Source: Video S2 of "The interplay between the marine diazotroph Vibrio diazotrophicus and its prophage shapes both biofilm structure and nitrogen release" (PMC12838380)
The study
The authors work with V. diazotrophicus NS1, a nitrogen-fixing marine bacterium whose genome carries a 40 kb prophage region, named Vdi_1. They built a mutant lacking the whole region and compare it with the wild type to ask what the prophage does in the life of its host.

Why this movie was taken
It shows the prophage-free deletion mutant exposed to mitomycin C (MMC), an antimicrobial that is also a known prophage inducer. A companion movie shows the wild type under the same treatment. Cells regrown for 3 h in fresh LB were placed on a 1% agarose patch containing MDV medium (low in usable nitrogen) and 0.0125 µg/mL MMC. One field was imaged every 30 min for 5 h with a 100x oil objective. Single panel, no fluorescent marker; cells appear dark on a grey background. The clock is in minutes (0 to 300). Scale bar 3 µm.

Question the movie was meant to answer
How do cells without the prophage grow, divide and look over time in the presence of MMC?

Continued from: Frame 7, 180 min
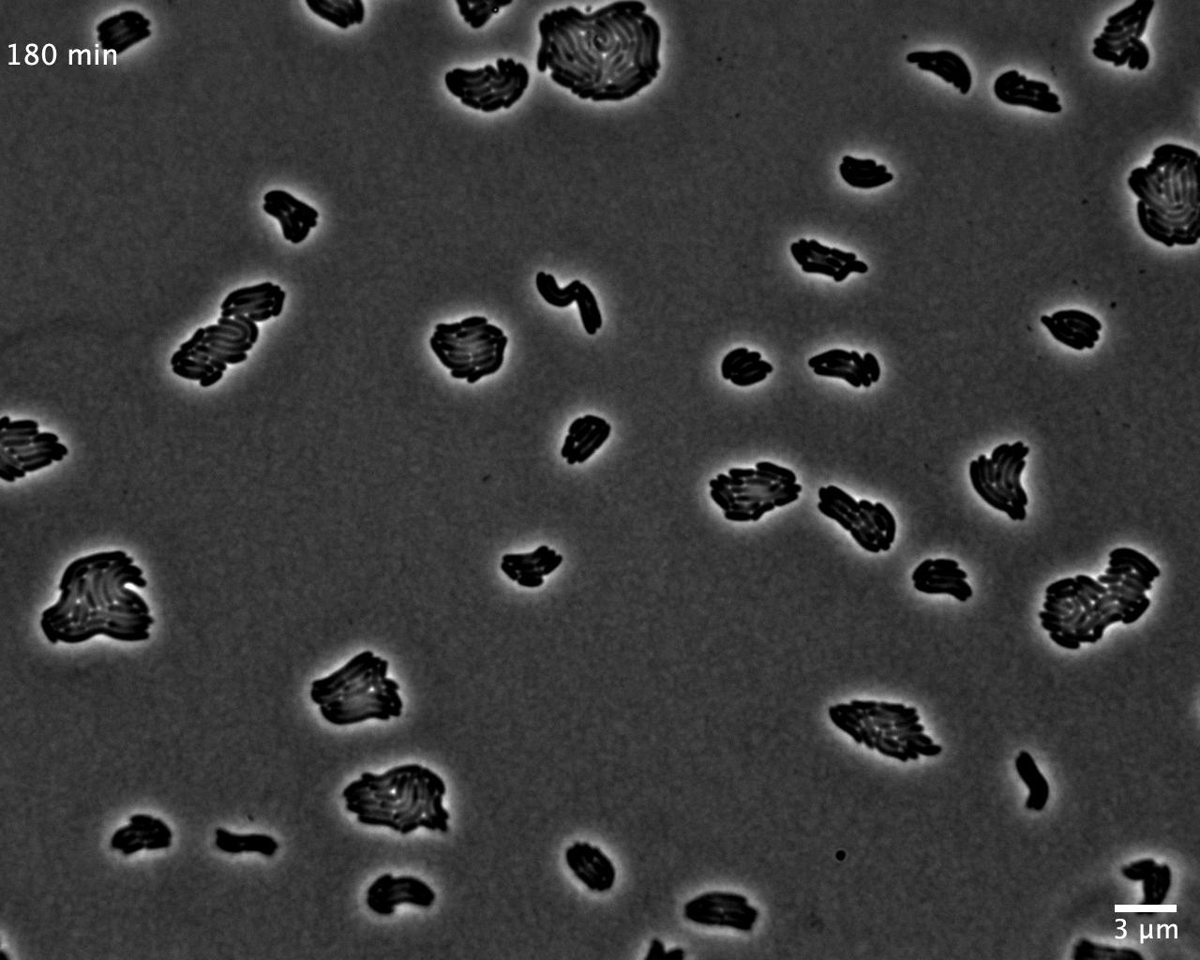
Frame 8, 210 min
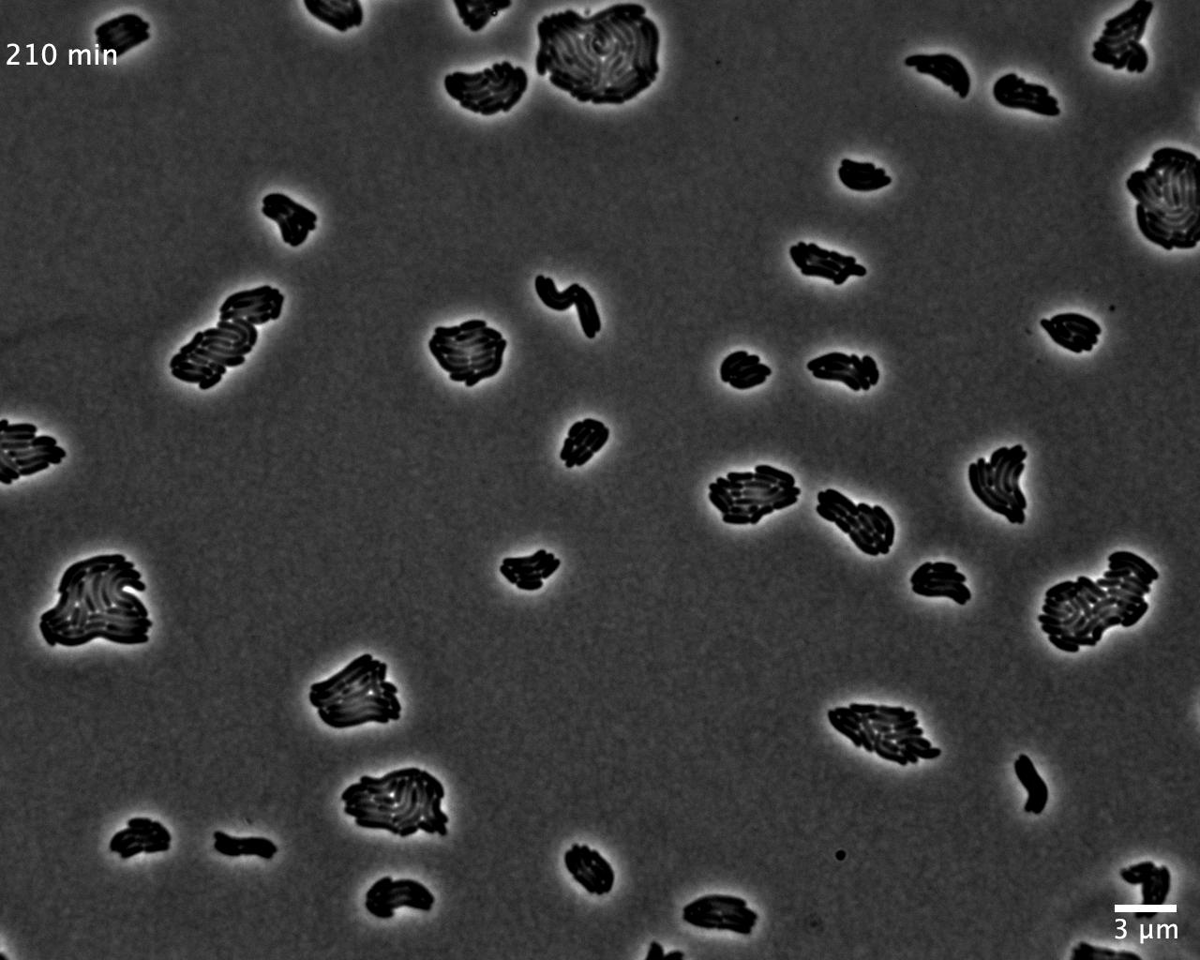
The prophage-free cells have now stopped growing. Small and large microcolonies cover the same area as half an hour ago, and the S-shaped group holds its bend. With almost no elongation to push them, nearly all rods keep their places, apart from the forked colony's arm settling further inward. This supports growth as the force behind the earlier rearrangements.

Division trails elongation briefly. The small oval group shows new junctions across its rods and sharper notches in its outline, and the gaps that appeared in other small groups at 180 min are still there, so those were probably real septa. A division block from SOS alone would do the opposite and let cells keep lengthening. Stopping growth while finishing divisions looks more like a general arrest, as in many bacteria entering stationary phase, probably from exhausted nitrogen, though DNA damage could contribute. *V. diazotrophicus* can fix N₂, but nitrogenase must be induced and is oxygen-sensitive; any fixation here is not yet supporting visible growth.

Cells remain phase-dark without visible lysis, so their envelopes appear intact, although this cannot prove they are viable.

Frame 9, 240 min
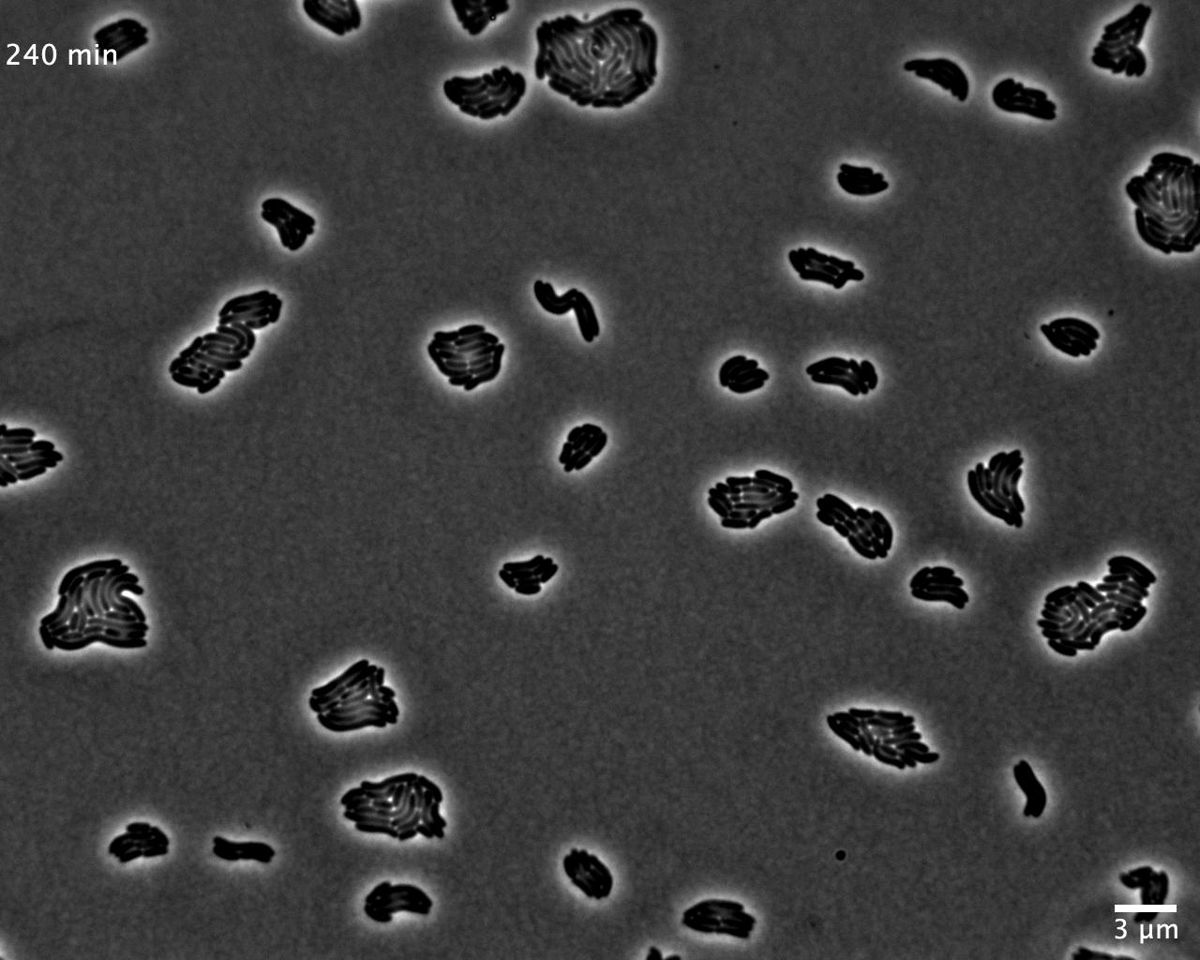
The prophage-free cells remain arrested: the S-shaped group keeps its bend, and rods hold the same neighbours. Colony outlines draw in by about 3% while the distances between colonies stay the same, so the cells themselves may be shrinking slightly, as starved cells can, rather than the patch contracting. I see no convincing new divisions.

The arrest has lasted about half an hour to an hour without turning into filamentation or widespread lysis. After four hours with mitomycin C, almost every cell I can follow is still phase-dark. One possible exception is the spindle-shaped group, where a patch about the size of one short rod has paled among dark neighbours; this may be a first cell losing its contents, but one such patch could also be a gap opening as rods shift.

SOS filamentation needs continued wall and protein synthesis, and starved cells may be unable to show it even if their DNA is damaged. Nitrogen exhaustion remains my preferred explanation for the arrest, but the movie cannot exclude DNA damage. There is also still no regrowth to suggest that nitrogen fixation has begun to supply these cells.

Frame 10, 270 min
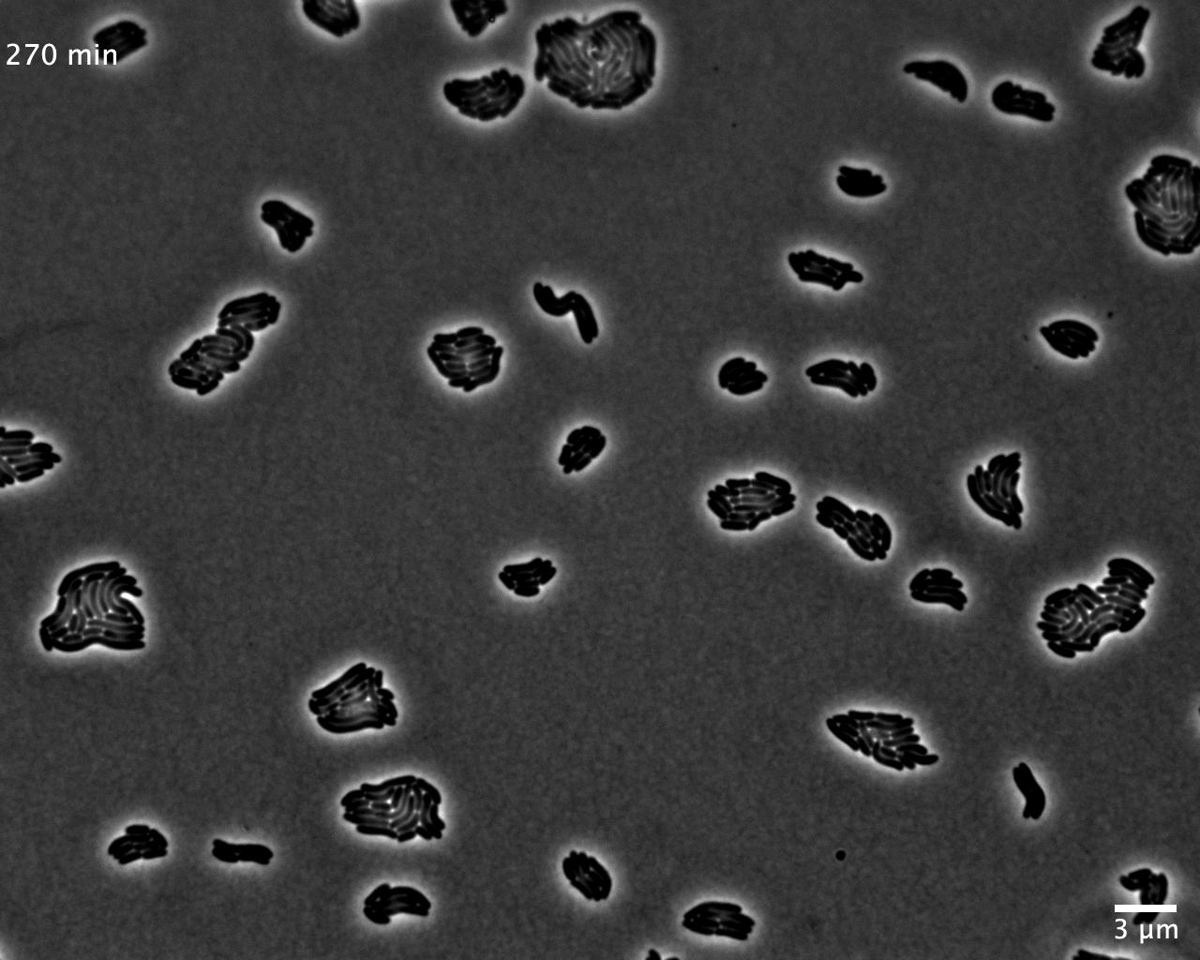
The first clear loss of cell contents appears in the prophage-free population while growth stays arrested. Inside the triangular group, rods that were dark have turned into a pale, mottled patch of about 0.5 µm², the area of about one short cell, while the rods around them stay dark and in place. In the joined chain, a rod at the far end and a few inner rods have also become mottled or greyer. Probably these envelopes have become leaky and cytoplasm has escaped, leaving ghosts. The pale patch in the spindle-shaped group is still there. Vdi_1 is absent, so it cannot be the cause; mitomycin C damage, autolysis in starved cells or another lytic element could be.

Most cells are unchanged: short, phase-dark, with the same neighbours, and outlines again about 3% smaller. The arrest has lasted at least an hour without filaments or regrowth.

The dose is low: *E. coli* prophage work mostly uses about 1 µg/mL mitomycin C [PMC6968986], and prophage-free *V. natriegens* elongated at 0.5 µM, roughly 0.17 µg/mL [PMC6696956]. The present cells may therefore have too little damage to filament, although species differ in sensitivity and morphology alone cannot show whether the survivors could resume growth.

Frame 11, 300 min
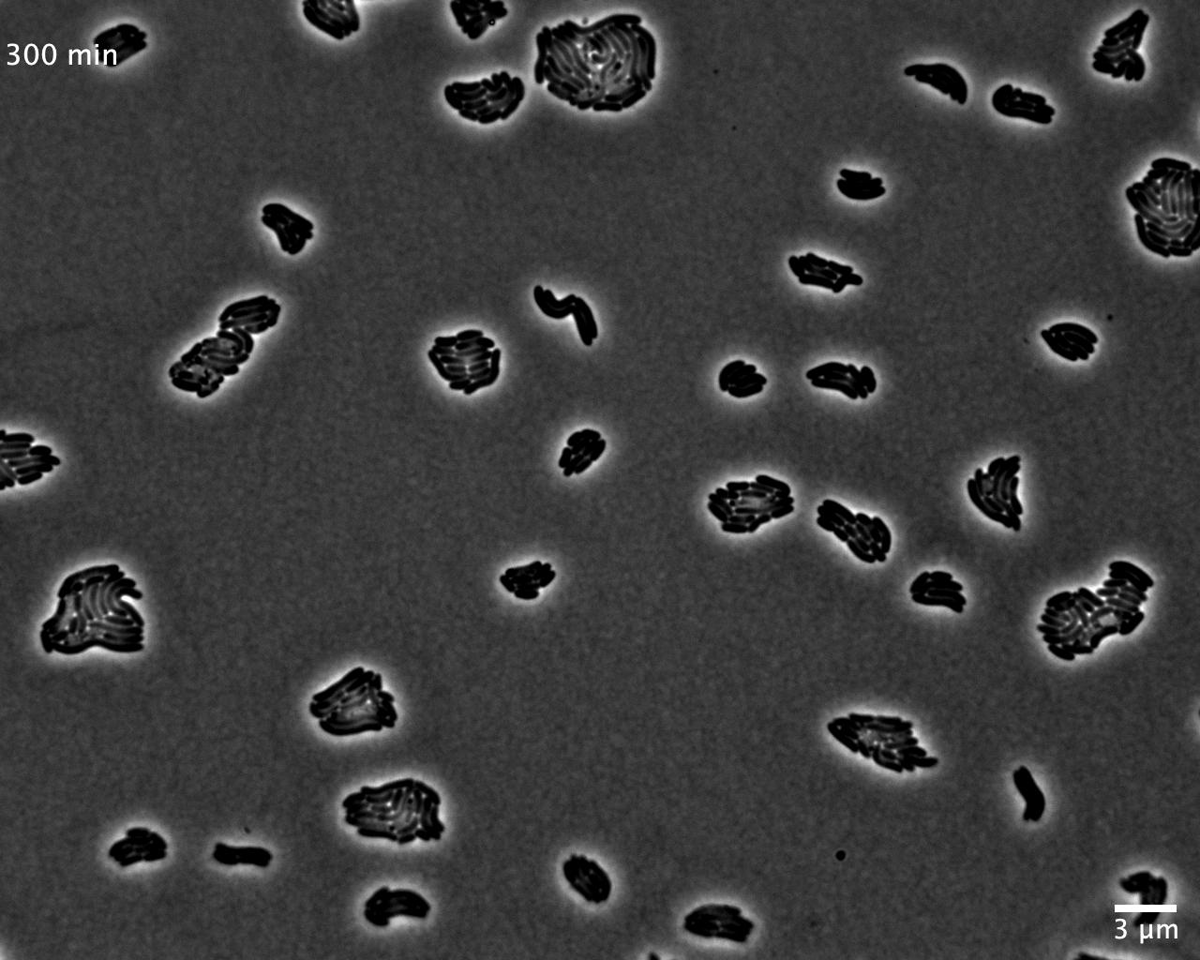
Loss of cell contents spreads through the arrested prophage-free population. At least eight colonies, roughly a quarter of those I can follow, now hold pale or mottled interior patches of about 0.1 to 0.5 µm², from less than a cell to about one cell each. They include the fan-shaped group, the oval group, the spindle-shaped group, the joined chain and the two colonies that merged. The triangular group keeps the pale patch it had at 270 min, so this loss lasts. Neighbouring rods stay dark and in place, so focus is unlikely; probably these envelopes have become leaky and the cells are ghosts.

In the chain and the spindle-shaped group the new pale areas lie next to cells that had already changed. This could mean that neighbours share a poor local condition, that lysed cells harm the next ones, or that related cells fail at similar times; the movie cannot separate these.

Vdi_1 cannot be responsible. Mitomycin C damage, autolysis during starvation, or another lytic element are all possible, and late drug killing becomes more plausible. Most rods remain short, phase-dark and unchanged, without filaments or regrowth. Overall, cells lacking Vdi_1 grew, slowed, stopped and then began to lose a minority of cells late in this low dose.

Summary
*V. diazotrophicus* cells lacking Vdi_1 grew steadily for two hours, stopped together, and later began to lose some members. At 0 min they were short, curved, phase-dark rods, and most had divided by 30 min. Up to 120 min each group grew about fourfold, a doubling of cell mass roughly every hour, probably on reserves from LB. Growth then fell abruptly: about 20% from 120 to 150 min, 6% by 180 min and none by 210 min. Elongating siblings buckled, slid and packed into parallel rows, and by 150 min some neighbouring colonies had merged. Rearrangement almost ceased with growth, which fits growth being its driving force. A few divisions finished as elongation stopped.

Cells stayed short throughout, with no clear filaments of the kind expected when SOS blocks division while growth continues. Small, isolated groups stopped alongside large ones, pointing to a shared cause: probably nitrogen exhaustion, though mitomycin C damage is possible. After 210 min outlines drew in by about 3% per half hour. A pale, mottled patch appeared inside the triangular group at 270 min and lasted, and by 300 min at least eight colonies held such patches, probably ghosts that had lost cytoplasm.

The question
Cells without the prophage grew and divided for about two hours, then arrested as short, mostly intact rods without filaments, with scattered cell loss from 270 min. The movie answers clearly for visible growth and shape: compare 0, 120, 150 and 210 min for growth and arrest, and 240, 270 and 300 min for lysis. It answers only partly for the drug's effect, because no untreated mutant is shown and low usable nitrogen could cause the same arrest. In the companion movie, most wild-type cells also grow and then plateau by about 210 min, so the arrest does not depend on losing Vdi_1; a few lone wild-type cells hardly grow at all. The late cell loss in the mutant does not need Vdi_1. Whether the prophage changes its frequency needs repeated counts, and viability cannot be judged from phase contrast.

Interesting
1. Late loss of contents falls mainly on interior rods, and in two colonies it grows beside cells already lost (240 to 300 min). Local starvation, oxygen depletion, autolysis or another lytic element could cause it. I am fairly sure of the loss, unsure of the cause. Test: longer imaging with propidium iodide, without drug and with added ammonium, plus sequencing of released phage DNA.

2. Founders behave strikingly alike. Twelve single cells had each grown 4.4- to 5.8-fold in area by 210 min, and final colony size mainly reflects how many cells began there. Random DNA damage that stopped individual lineages would probably scatter these values more, so a shared nutrient limit is likelier. I am confident of the similarity, less of the cause. Test: vary nitrogen and drug dose independently, with an SOS reporter.

3. Sisters usually fold side by side, yet one group keeps an S-shaped bend from 150 min. Surface adhesion may favour flank contact, with some poles staying linked. The pattern is clear, the mechanism a guess. Test: adhesin or matrix mutants on agarose of varied stiffness.

